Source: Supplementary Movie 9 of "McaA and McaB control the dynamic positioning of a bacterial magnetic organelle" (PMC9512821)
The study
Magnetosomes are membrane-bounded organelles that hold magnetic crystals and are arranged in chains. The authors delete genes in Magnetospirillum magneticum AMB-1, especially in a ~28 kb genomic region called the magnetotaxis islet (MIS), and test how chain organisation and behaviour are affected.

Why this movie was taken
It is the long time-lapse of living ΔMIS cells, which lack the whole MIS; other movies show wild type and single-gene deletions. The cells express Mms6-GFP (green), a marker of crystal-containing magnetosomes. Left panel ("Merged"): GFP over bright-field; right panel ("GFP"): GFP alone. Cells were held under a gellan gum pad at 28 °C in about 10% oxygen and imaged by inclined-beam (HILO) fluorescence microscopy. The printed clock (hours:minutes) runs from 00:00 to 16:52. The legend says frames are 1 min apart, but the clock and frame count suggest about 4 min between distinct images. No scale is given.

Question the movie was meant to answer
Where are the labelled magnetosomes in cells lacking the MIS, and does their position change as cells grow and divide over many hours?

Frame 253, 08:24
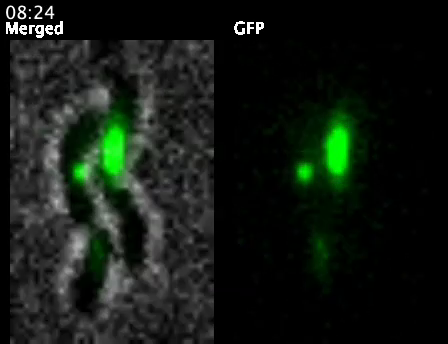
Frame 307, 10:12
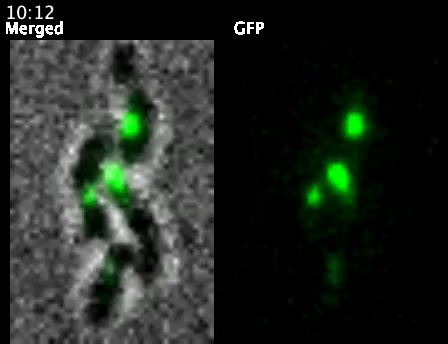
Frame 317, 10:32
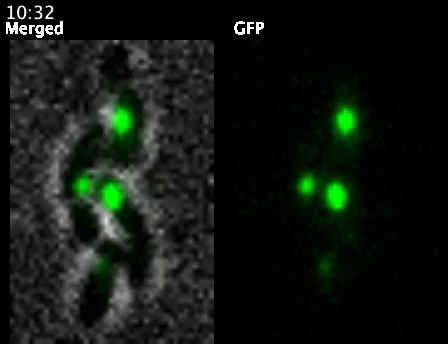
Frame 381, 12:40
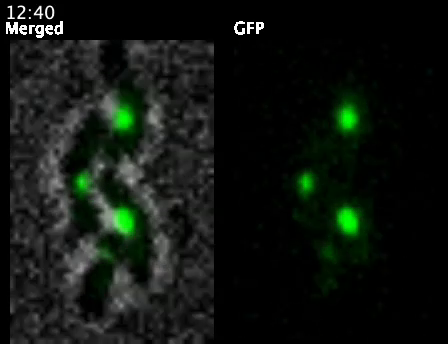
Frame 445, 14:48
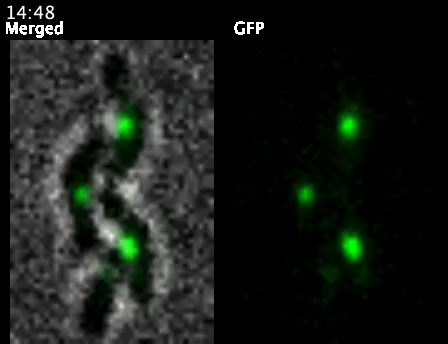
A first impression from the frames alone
A small outlying magnetosome group appears to advance ahead of the main group while the main group pauses. Seen: a dim Mms6-GFP spot sits inward of the main group at 11:04, 11:32 and 12:02 and is gone by 12:30, when the main group has moved inward. By eye, the spacing shrinks between 11:04 and 11:32 as the main group takes its first step. It widens again by 12:02, with the dim spot farther inward and the main group almost still. Established: MamK filaments are thought to carry chains from the new pole to midcell in MSR-1. Inference: a few magnetosomes may travel first on the same track and later be caught up, giving start-stop transport by a linked but divisible cargo. It is also a brief exception to the one-group-per-cell pattern, so separate groups may form without the MIS but fail to last.

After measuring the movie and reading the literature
A small organelle group strays ahead, wanders, fades
In one bacterium that had just divided, a faint speck of magnetic organelles left the front of the main cluster, crossed towards the far end of the cell in about 12 minutes, wandered there for about an hour and faded, while the main cluster followed slowly in steps of its own.

What could not be tested comes first: MamK is not labelled, the main group is saturated in display, wild type was not opened, and there is one tracked excursion in one ΔMIS cell. So separation is seen, but its cause, and whether the speck rejoins, are not.

After the right-hand cell divides at about 10 h, its magnetosomes split into two bright groups that move away from the new poles. In the lower daughter a dim speck leaves the front of the bright group. It is not noise: it is found apart from the group in 37 of 39 images at frames 328-366, lies in the dark body of that cell, and moves while the spot in the touching cell stays put.

The speck crosses about a quarter of the cell length in 12 min, then wanders both ways in the old-pole half for about an hour. The spacing shrinks from 11:04 to 11:32 and widens by 12:00, as the first reader saw (56, 43, 49 px). The 11:04-11:32 move was not the main group's first, which came right after division.

The interpretation holds in part. A divisible cargo is shown in this cell. Shared travel and capture are not. After the first run there is almost no net direction, its steps are unrelated to the main group's, and its spread grows like slow diffusion. Two measurements favour directed motion: the first run is faster than the wandering predicts (P = 0.002-0.018, interval chosen afterwards), and all three departures in this cell go to the same pole. But one of the three began at frames 284-290, before division, so leaving does not depend on recentring. After loss, dim light stays ahead of the group for a while, then evens out; joining, fading and spreading cannot be told apart.

It is not the sole exception to one group per cell. Two of four daughters in this movie had a second spot, and so did 1 of 2 ΔmcaA daughters in Movie 7, where it lasted 3 h without merging. The full detach-run-fade sequence was seen in 0 of 4 independent other movies. Movie 6 is this same cell.

The paper's Fig. 8b kymograph contains the event as a faint unlabelled line, and Fig. 8c the ΔmcaA leader; the text read mentions neither. Small fast and large slow foci are known in AMB-1 lacking MamK (PMC5550748). The speck looks slower than those, hinting at tethering, though the pixel scale is my estimate.

Best reading: a loosely held fragment shed from one end of the group, ordinary in kind and new only in setting. The useful test is unsaturated imaging of many ΔMIS and wild-type cells with labelled MamK, before and after division, counting departures in each direction and rejoining.

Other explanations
1. Reader's reading: magnetosomes travel first on the same MamK track and are caught up. About 20%. For: the fast first run, and 3 of 3 departures towards the lower pole. Against: 1 of 3 began before division, when the main group was not recentring; later motion is both ways; steps do not track the main group; gap about 45 px just before loss. Joining is neither shown nor excluded: dim light stays ahead after loss (20 vs 14 ahead vs behind at frames 374-382; 16.5 vs 12.1 at 395-420) but the imbalance is almost gone by 450-480 (12.1 vs 11.9). In Movie 7 the leader is not caught in 3 h. 
2. Newly made magnetosomes or vesicles lighting up near the pole. About 10%. Against: frames 328-334 show a continuous path out of the main group. 
3. Another cell, crosstalk, drift or roll. Under 5%. The spot sits in the dark body of this cell and moves along its axis while the neighbour's spot stays. 
4. Bleaching as sole cause of loss: unlikely, as the dim lower-left spot stays at about 50-85 units. Defocus or spreading remains possible.

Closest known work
PMC5550748 (opened, passages read), nearest: AMB-1 under the same HILO imaging; ΔmamK cells have small fast and large slow diffusing foci, and ATPase-defective MamK gives magnetosomes that repeatedly attach and detach. Same: small foci more mobile, loosely held. What is left as new: one such focus leaving a cohesive group in a ΔMIS cell in which mamK was not deleted, around division. 
PMC5059902 (opened, passages read): MSR-1 segregation and MamK treadmilling, fragmented chains in MamK mutants; no leading small group in those passages. 
PMC13170167 (opened, passages read): McaA/McaB and MamK dynamics; no satellite in those passages. 
PMC9512821 (source, opened): plots the track, does not describe it.

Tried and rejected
Drift, crosstalk, saturation, duplicate frames and roll were tested or argued out. A first bright-field registration failed on a library argument, so a fluorescent reference spot was used. The first satellite finder locks to about 20 px from the main group's centre when no separate spot exists, so gaps near 20-22 px are not detections; a check used a stricter separation (over 28 px). Movie 6 was rejected as a repeat because it is the same cell. Merging as the cause of loss could not be tested because the main group is saturated. A link to recentring alone was rejected, since an earlier departure came before division.

